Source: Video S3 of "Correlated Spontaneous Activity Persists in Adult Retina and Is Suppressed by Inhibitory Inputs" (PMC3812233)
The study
The authors use patch-clamp recording and calcium imaging in isolated wholemount mouse retina to study spontaneous activity, and test how inhibitory transmission and other signalling mechanisms affect it.

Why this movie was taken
It is part of a set comparing retina under control and drug conditions. The retina is from a wild-type C57BL/6J mouse aged P47, viewed from the ganglion cell side. Cells were bulk-loaded by local injections of the calcium indicator Oregon Green 488 BAPTA-1 AM (green, brighter when calcium rises). Strychnine, SR-95531 and TPMPA ("SST") block glycine, GABA-A and GABA-C receptors. Single panel, labelled 20x. The green background is the original epifluorescence video; the overlaid colour gradient is ΔF/F relative to the initial frame, calculated per pixel, noise-filtered and shown only above 50% of maximum. Video was acquired at 24 frames per second and averaged in pairs to 12 ΔF/F frames per second. Playback speed, clock and scale bar are not given.

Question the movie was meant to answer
What, if any, spontaneous calcium changes occur in the ganglion cell layer when inhibitory receptors are blocked, and how are they arranged in space and time?

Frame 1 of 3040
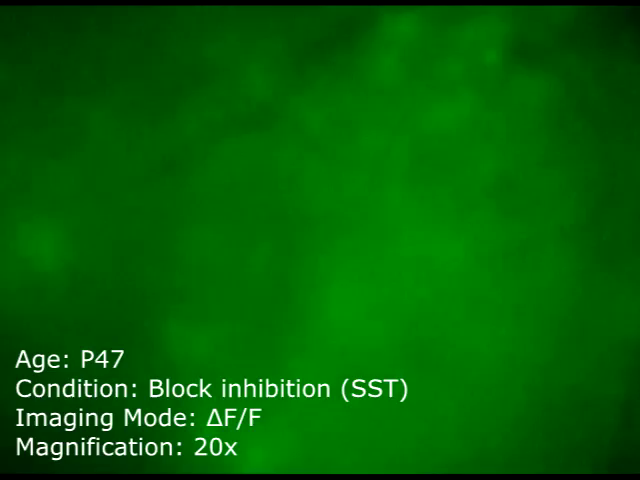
The tissue is the ganglion cell layer of an adult mouse retina, where ganglion cells lie among displaced amacrine cells. Ganglion cells normally receive glutamate from bipolar cells, while amacrine cells restrain both with GABA and glycine; GABA-C receptors act mainly on bipolar terminals. In neonatal retina, neighbouring cells fire together in propagating waves, first cholinergic and later glutamatergic, and these fade around eye opening, at about two weeks. At P47 the circuit is mature. Strychnine, SR-95531 and TPMPA now remove the fast inhibition, so the experiment asks whether the remaining excitatory network, with its glutamatergic synapses and gap junctions, can still generate correlated activity by itself. Depolarised, spiking cells should admit calcium through voltage-gated channels and brighten Oregon Green BAPTA-1.

At this moment the layer provides only its reference state. Indicator fluorescence is diffuse and uneven, with a few soft patches that are probably somata or clusters of loaded cells, blurred by out-of-focus light. This pattern mostly reflects how much dye the cells took up around the injections, so a brighter patch is not necessarily a more active one. No ΔF/F signal is overlaid, but this frame is itself the baseline, so its absence cannot show that the cells are silent.

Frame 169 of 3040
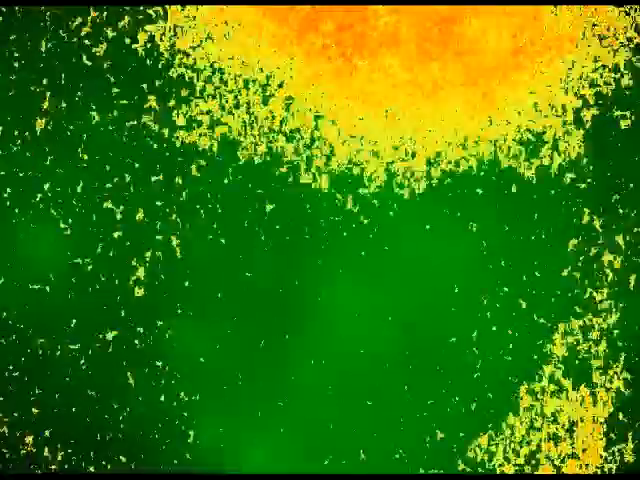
The ganglion cell layer, active only locally at first, has now produced a large, spatially coordinated calcium rise. The early overlay was mostly flickering specks over dimly loaded tissue where ΔF/F is noisy, but the later entry margin and its adjoining corner lit up briefly around frames 37-43, and the margin again at 79. These were probably small events that failed to spread. The large rise was already present at 157 in two places, a patch on this margin and a separate band along the neighbouring flank. By 169 the margin's territory had deepened from about an eighth to a third of the field, strongest at the edge and weakening inward to a ragged border, while the flank band had thinned to its far corner. The central tissue stays below threshold despite being well loaded, so dye distribution does not explain the pattern.

Neighbouring cells are therefore rising together, though blur hides individual somata. The inward advance and the gradient fit a wave entering from outside the field. The second patch appeared with the first, so it could be another initiation site or part of the same curved front. Probably, disinhibited bipolar terminals are releasing glutamate onto many ganglion cells at once, perhaps helped by gap junctions; this movie alone cannot separate these routes.

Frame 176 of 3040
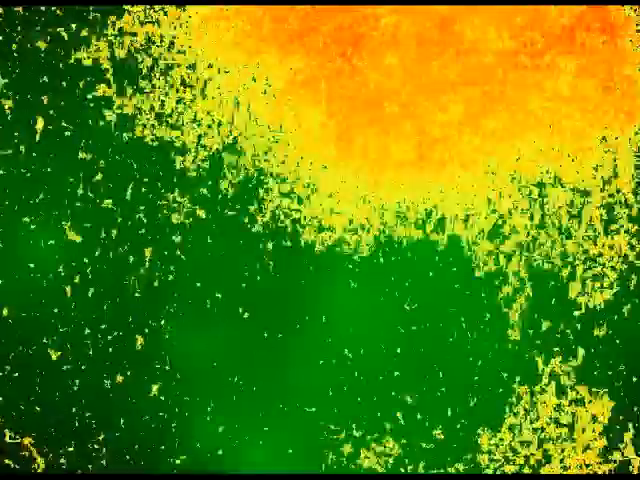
The active population is now spreading, so the earlier suggestion of a wave entering from outside the field gains support. Cells in the previously silent, well-loaded tissue ahead of the border have crossed threshold, and the front has moved inward along most of its length, furthest on the side nearer the second patch. Most of this advance was complete about halfway through the interval; the apparent pause afterwards may only be repeated display frames.

Cells behind the front keep gaining calcium and none has visibly recovered, which fits sustained depolarisation or burst firing while neighbours are recruited. Probably each newly excited zone drives the next through glutamate release and spread, gap junctions, or both, with no fast inhibition to stop it.

The corner patch persists but has not clearly grown or joined the front. The far side and the central tissue ahead remain below threshold, so recruitment is sequential rather than simultaneous.

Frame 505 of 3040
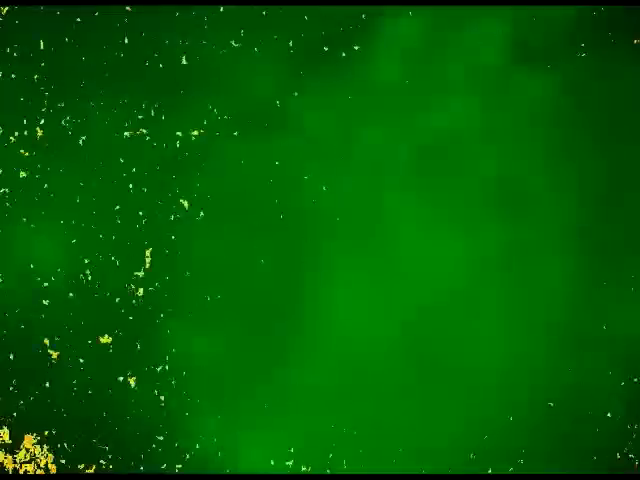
The disinhibited network has completed one large wave, recovered, and produced a smaller second event. The first wave filled the flank, joined the earlier corner patch and invaded most of the centre. At its height near frame 199 it covered about three quarters of the field, including sparse, weak recruitment of the far side. Calcium then peaked in the corner at the end of the flank, while cells near the entry margin were already declining, so excitation moved on as the first recruits recovered. The last signal to fade lay in that late-peaking corner and along a band inside the wave, and the field then fell nearly silent.

Fast inhibition is therefore not needed to end the event. Vesicle depletion, receptor desensitisation or calcium-activated potassium currents could do so, but are not tested here.

The later event (about 409-475) was weaker and appeared at the margin opposite the first entry, with brief patches at the entry margin and its corner. Most of its territory had already been crossed by the first wave, some of it only weakly, so that tissue had become excitable again and the event did not simply fill spared tissue. It had ended by 481; the speckled patch now in the opposite dim corner has newly appeared where loading is poor and is probably noise.

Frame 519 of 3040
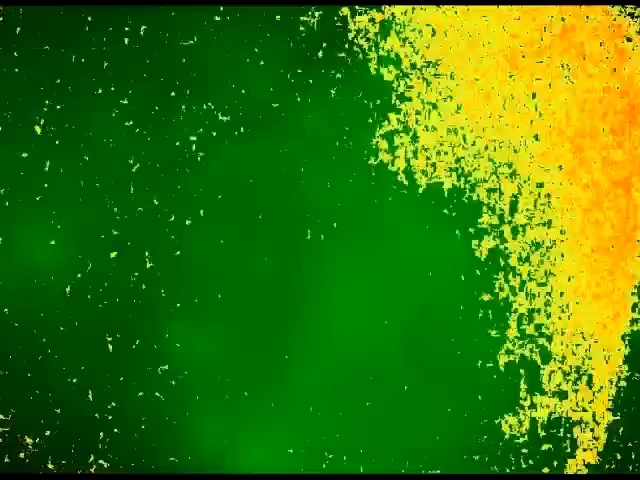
The flank that the first wave used has recovered and is firing again, now in a third coordinated event. Calcium first crossed threshold in a small cluster at the flank margin, after the second event had ended and the field had been nearly silent. The active territory then expanded abruptly to a broad, continuous sheet, strongest near that margin and ragged at its inner border. The apparent halt afterwards is probably a repeated display frame, not a plateau.

All of this tissue took part in the first wave, so it has become fully excitable again. That fits a network that must recover after a large wave, but does not show that refractoriness sets the path, because the second event also used tissue the first wave had crossed and the nearby corner had flickered on in between. Recovery of bipolar vesicle pools or decay of calcium-activated potassium currents could set the interval, but neither is measured here. The expansion outran the sampling, and a 50% cutoff can make a shared, graded rise look like a jump, so its speed is uncertain. The central tissue and one dim corner beside the active band remain below threshold.

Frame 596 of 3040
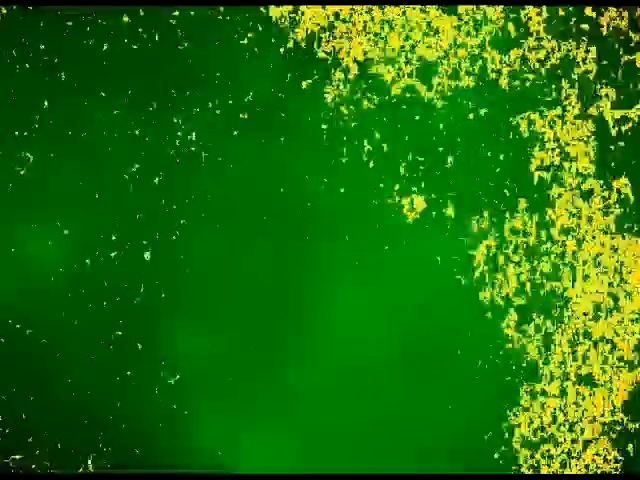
The third event has peaked and is now ending without fast inhibition. Calcium kept climbing after the last note, confirming that the apparent halt was not a plateau. The active territory pushed inward into part of the well-loaded centre that had been below threshold, then stalled with the far side still unrecruited.

As the border was stalling, the strongest signal shifted along the margin toward the dim corner, while cells nearer the entry side were already declining. Excitation therefore probably travelled along this flank again, as in the first wave. The signal then fell across the whole sheet, breaking up first in its interior and leaving speckled remnants along two margins. This shrinking border is probably cells dropping below the 50% cutoff as calcium is cleared, rather than a wave running backward.

Bursting has probably stopped or weakened, with pumps and Na⁺/Ca²⁺ exchange removing calcium; indicator fluorescence would outlast the spikes. Synaptic depletion or calcium-activated potassium currents remain candidate terminators.

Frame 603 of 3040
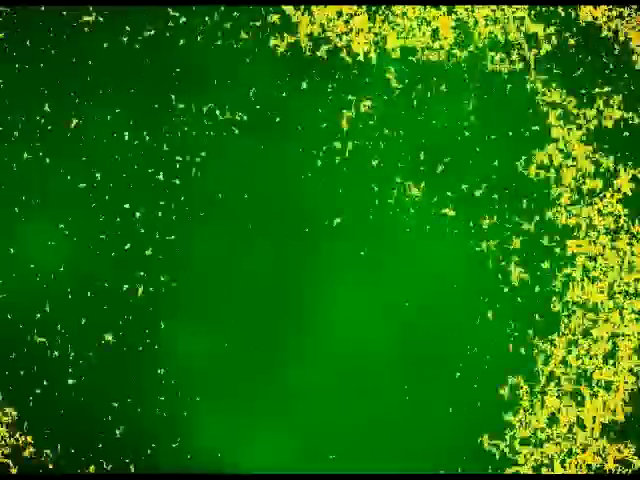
The third event is still subsiding, and recovery is uneven across the recruited tissue. Cells on the inward side have mostly dropped below threshold: the sheet beside the well-loaded centre has thinned to isolated flecks, and the band linking the two margins has narrowed. Signal along the outer margins persists, and at one end of the flank it is as dense as before or slightly fuller. The weakly recruited inner cells probably needed to lose little calcium to fall below the 50% cutoff, while strongly driven or later-recruited cells take longer to clear theirs. This is decay, not a front moving outward. The change came in one early step, followed by what is probably a repeated display frame, so its rate cannot be read.

A small cluster has also crossed threshold at the diagonally opposite corner, in tissue this event never reached. It could be a new initiation site firing before the first territory has recovered, but loading there is poor and the surrounding specks have multiplied too, so noise remains possible unless it grows.

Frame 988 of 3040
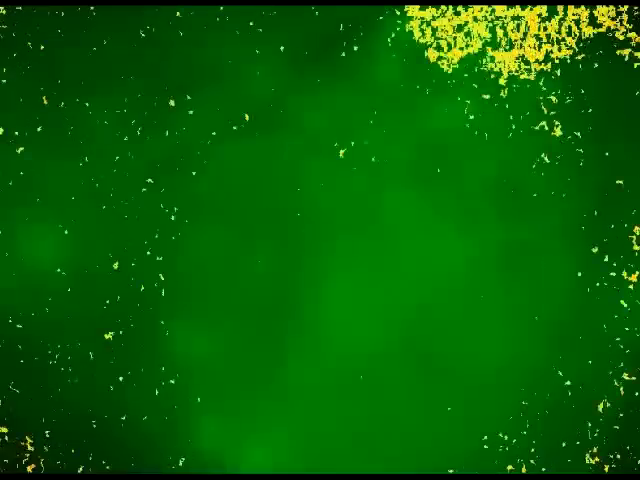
The disinhibited network has finished its third event and then fired a series of short, local events that did not become field-wide waves. The flank and entry margin cleared by about frame 619. The opposite-corner cluster never grew, making noise the better explanation for it than a new initiation site.

Near silence was then broken repeatedly around one corner, where the entry margin meets the flank. Patches appeared there at about 655, 709 and 769, and at 817-853 a stronger graded event ran along both adjoining margins to cover about an eighth of the field before fading. A small patch also rose briefly at the far end of the flank. Weaker patches followed at the entry margin and mid-flank near 871 and 931, the latter slipping along the flank as it faded. Dense signal has now returned at the entry margin, and the centre remains below threshold.

Starts in this region are thus spaced about 50-60 frames apart, a loose rhythm that suggests a nearby site, perhaps outside the field, that reaches threshold regularly. Initiation is therefore more frequent than large-scale recruitment. Probably a start spreads only when enough neighbours have recovered their glutamate release or membrane excitability, or are strongly enough coupled, while earlier starts die out locally.

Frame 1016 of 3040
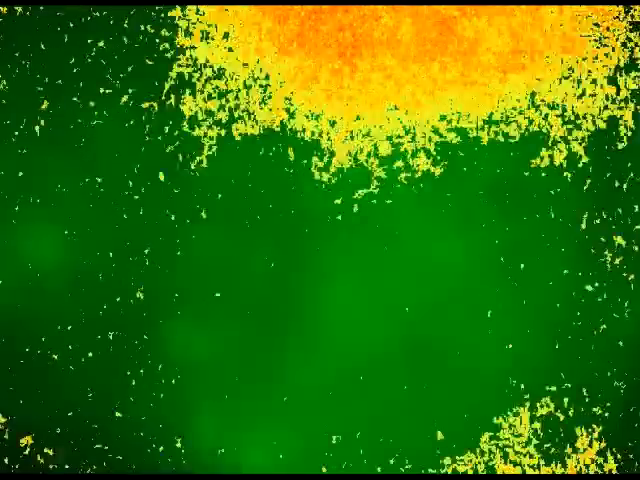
The local start has become a regenerative wave, so the disinhibited network can again recruit widely after a series of starts that stayed local. Cells first crossed threshold farther along the margin, with a small cluster appearing just ahead of the band. The active territory then pushed abruptly inward as a tongue. After that its inner border nearly stalled, while calcium behind it kept rising and recruitment continued sideways along the margin in both directions. The strongest signal broadened the same way, so this is not one front advancing evenly.

Probably, glutamate release and electrical coupling re-excite recovered neighbours, while cells toward the centre are less excitable or more weakly driven. High resting fluorescence there could also hide small rises below the cutoff.

A second patch has grown steadily at a corner on the opposite margin, with mostly silent tissue between it and the main territory. This makes noise unlikely; it is probably a separate initiation site or a wave entering from outside the field.

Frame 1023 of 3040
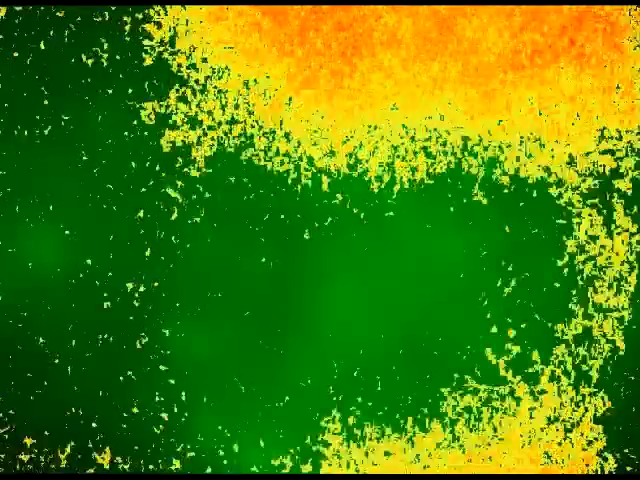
The two active territories have become continuous, so excitation now curves around the silent centre instead of occupying separate sites. Cells in the strip between them, which held only scattered flecks, crossed threshold along most of its length in one early step, too fast at this sampling to tell whether two fronts met or one curved wave swept through. The corner patch also spread along its own margin, confirming that it is real recruitment. Meanwhile calcium kept rising in the first territory, with a second strong zone developing toward the adjoining corner.

The inner border of the first territory mostly filled in rather than advancing. High resting or out-of-focus fluorescence may hide small central rises, but the equally dim far side is still largely silent, so poor loading alone does not create the signal. Recruitment probably follows the better-recovered or more strongly coupled tissue, through glutamate, gap junctions or both. No recovery is visible yet.

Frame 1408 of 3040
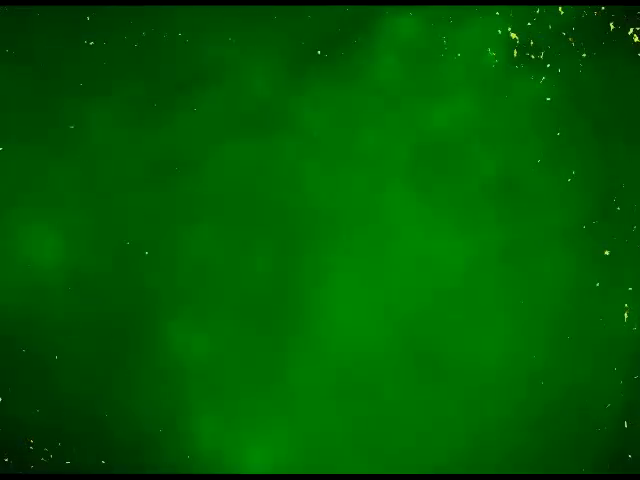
The wave closed in on the silent centre from both sides and recruited almost the whole field before ending without fast inhibition. The arms along the entry and opposite margins converged between frames 1027 and 1039, so central tissue was invaded from its edges, and coverage reached nearly nine tenths of the field; only part of the far side stayed below threshold. Central cells rose strongly, so they are excitable and dye loading did not fully mask them. Tissue at the entry margin was fading from about 1081 while the centre was still high, so recovery there followed early recruitment. The last strong signal lingered in the centre and the far corner of the flank.

Local activity then resumed in the tissue the wave had crossed: a weak patch at the corner near 1195, another along the flank at 1207-1213, and a further corner patch at 1243. After a quieter period a stronger local event filled the corner and both adjoining margins from 1333, peaked near 1345 at about an eighth of the field, and shrank back without spreading. A thin strip along the flank flickered on at 1387-1399, and only specks remain.

Initiation thus returns before widespread recruitment does. Probably cells near the starting site can fire again while most neighbours have too little release or excitability to be carried along, which would let recovery state set wave size.

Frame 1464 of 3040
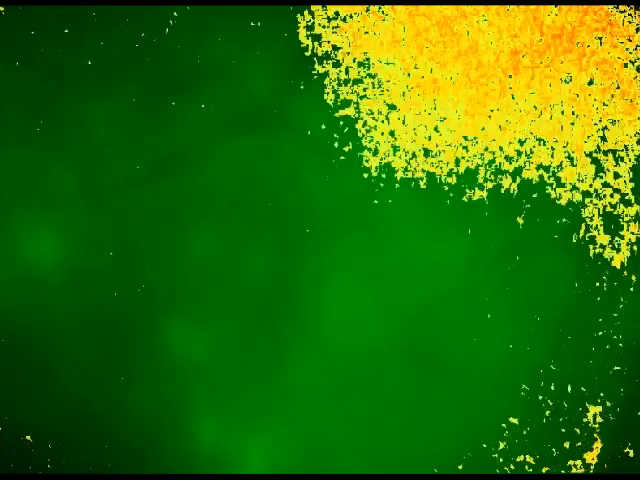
The disinhibited network has fallen silent and then fired a new, much larger coordinated event. The last specks in the corner and along the adjoining margin cleared early, and only noise-level flicker followed. Sparse flecks then gathered at the margin, and by the next sampled moment a dense sheet of tissue had crossed threshold. Calcium is highest near the corner and falls toward a ragged inner border, fitting a wave entering from the edge, though the onset was too fast to show direction.

This corner held the remnants of the preceding local event, so that tissue apparently recovered after only a short silence. That weakens a simple rule of long refractoriness after any event; a small, weak event probably depletes synaptic release less than a large wave.

A separate cluster at the far end of the same side appeared slightly earlier and has grown, while only a few flecks lie between. It is probably a second initiation site or another part of a front outside the field. The centre remains below threshold for now.

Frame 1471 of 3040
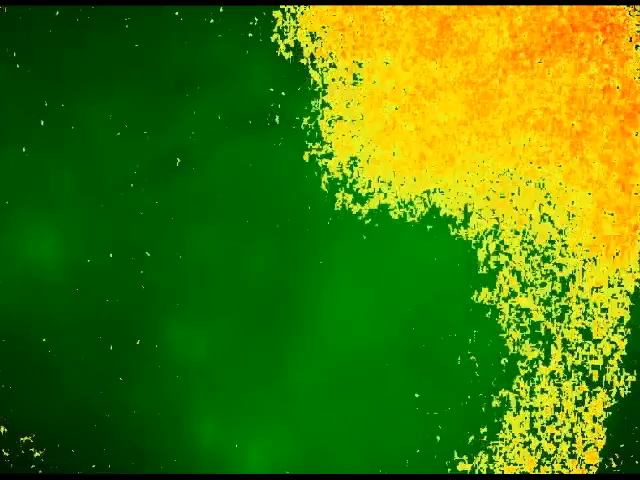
The two active territories have joined, and recruitment now runs along the whole side of the field. Cells in the strip between them, which had held only scattered flecks, crossed threshold along nearly its full length in one early step. That is too fast to tell whether one front ran along the strip, two fronts met, or a wave arrived broadside from outside the field. The strip is still weak and porous, probably because its calcium is only just above the cutoff, rather than because silent cells are interspersed.

Calcium also kept rising in the first territory, and its strongest zone extended along the margin toward the strip, so excitation is still building with no recovery visible. The inner border advanced less, leaving the well-loaded centre below threshold. A similar curved pattern preceded central invasion in the large wave, so this centre may simply be recruited later.

Glutamate release, gap junctions or both probably carry the spread. The few new flecks in the opposite dim corner could be noise.

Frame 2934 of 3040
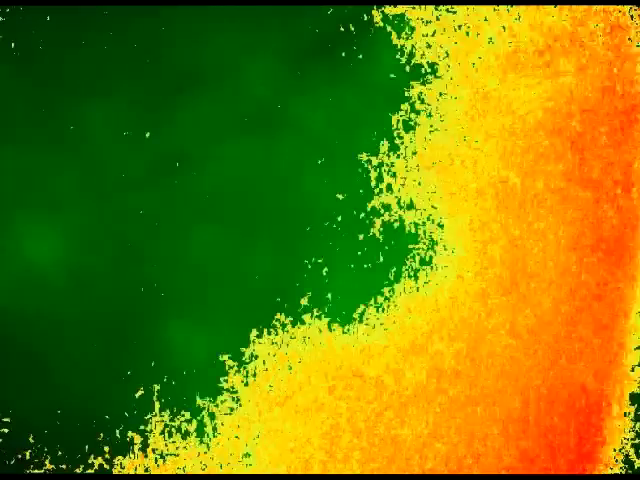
The disinhibited network still generates large coordinated events late in the recording, and their starting points and paths vary. The previous wave filled about half the field by frame 1501, then its entry margin dropped out while new fronts ran along the two margins that lead to the far flank. By 1573-1597 the far flank was almost fully recruited as the original side recovered. The activity had crossed the field, and then pushed back into central tissue that had just fallen silent, before fading by about 1765. The far flank is therefore excitable, and part of the centre could be re-excited within one event.

Local events followed, mostly at the usual corner (a larger one at 1819-1867). A second crossing wave (2083-2281) again ended in the far flank. A later event, from 2479, reversed the usual path: it rose at the far end of the flank, climbed to the corner, then spread along the margin that is usually the entry side, while the flank behind it faded.

After more local starts and near silence, the present wave appeared at 2923 along the margin opposite the usual entry and on the flank. It has spread into a continuous sheet over the flank, that margin and much of the centre, with the far flank silent. Its calcium is about as high as in the earlier large waves, arguing against rundown. Variable origins on a shared excitable sheet fit local differences in recovery of release or membrane excitability, which are not measured here.

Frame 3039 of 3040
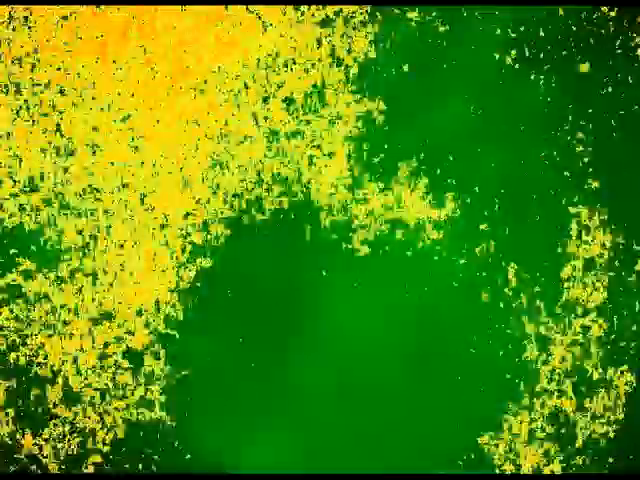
The disinhibited network has carried this wave right across the field, and the recording ends while its last recruits are still active. The front ran first along the adjoining edge to its corner, then advanced through the remaining centre into the far flank, which was silent at the start. It repeats the crossing pattern of the earlier large waves, in which activity in the far flank is the late phase of a wave that began on the other side.

Calcium along the flank was falling before the far flank filled, so recovery began behind the front while excitation continued ahead, without fast inhibition. The lower-signal part of the centre beside the starting margin had been among the first tissue recruited and was also the first to drop out, opening a gap that then widened and joined a second gap near the usual entry corner. Recruitment order does not explain everything, however: a strip near the strongly driven flank margin was also recruited early, yet persists. Weaker responses and high resting fluorescence probably both bring central tissue below the cutoff sooner; a bright spot in the far flank also stays unmarked.

Glutamate release, electrical coupling or both probably sustain the spread, with local depletion or calcium-activated potassium currents ending it.

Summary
In mature retina, bipolar cells excite ganglion cells with glutamate while amacrine cells restrain both with GABA and glycine. Here that fast inhibition is blocked, and the ganglion cell layer produces recurrent calcium waves. Times are frame numbers because the playback speed is unknown. After brief local patches (37-43, 79), a wave entering by 157 recruited about three quarters of the field (199), and a weaker event at the opposite margin followed (409-475). The flank fired again from 511 and had subsided by about 619. Repeated local starts (655-949) preceded a wave from 985 that closed in on the centre and filled nearly the whole field (1063). A local event (1333-1375) was followed by a wave from 1459 that crossed to the far flank by 1600, as did another from 2083. An event from 2479 travelled along the flank in the reverse direction. The last wave started at the opposite margin (2923) and was reaching the far flank while its origin recovered at 3039. Probably, glutamate release, gap junctions or both recruit neighbours, as in developmental glutamatergic waves (PMC4861735), while synaptic depletion or potassium currents end each event.

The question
With inhibitory receptors blocked, calcium rises together across neighbouring tissue in recurring events. Seven larger events began about 350-620 frames apart and covered from roughly a quarter (2563) to nearly nine tenths of the field (1063, 2995). Between them, smaller patches rose and died locally, often about 50 frames apart and near one corner. Recruitment is sequential, clearest in the crossing waves (1459-1765, 2083-2281, 2923-3039). The movie answers clearly that coordinated waves occur and how they move at this scale, although many onsets lie at the field edge and the 50% cutoff hides weak rises. Alone, it cannot show that blocking inhibition caused the waves. An untreated control is available only at higher magnification; frames sampled from it show no obvious coordinated brightening. The same field in nifedipine shows only noise-like specks, so the waves, or at least their calcium signal, depend on L-type calcium channels. Individual cells and absolute wave speed are unresolved.

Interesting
1. One corner and its adjoining margins produced most local events and the early territory of several large waves (985, 1459, 2083), but the 2479 and 2923 events began elsewhere. A nearby excitable region probably starts activity often, without controlling it; an edge or injection effect is possible. Confidence is moderate. Lower-magnification imaging, with the field shifted, would locate the origins.

2. Starts are far more frequent than large waves, and event size is not simply set by which tissue was spared: the second event mostly overlapped the first wave's territory, and central tissue was re-excited within one wave (1597-1633). Models of developmental waves derive variable size and borders from activity-dependent refractory periods (PMC2098868), which could apply here. Confidence is low to moderate. Long recordings could relate extent to local silent time, and evoked bipolar input at set delays after a wave could test for depletion.

3. The well-loaded centre often stays below threshold, yet it is recruited strongly when fronts converge (1027-1039). It may be weakly driven, or high resting fluorescence may dilute ΔF/F. I favour a mixture, with low confidence. Two-photon imaging of single cells, with patch recordings from centre and flank, would separate these.

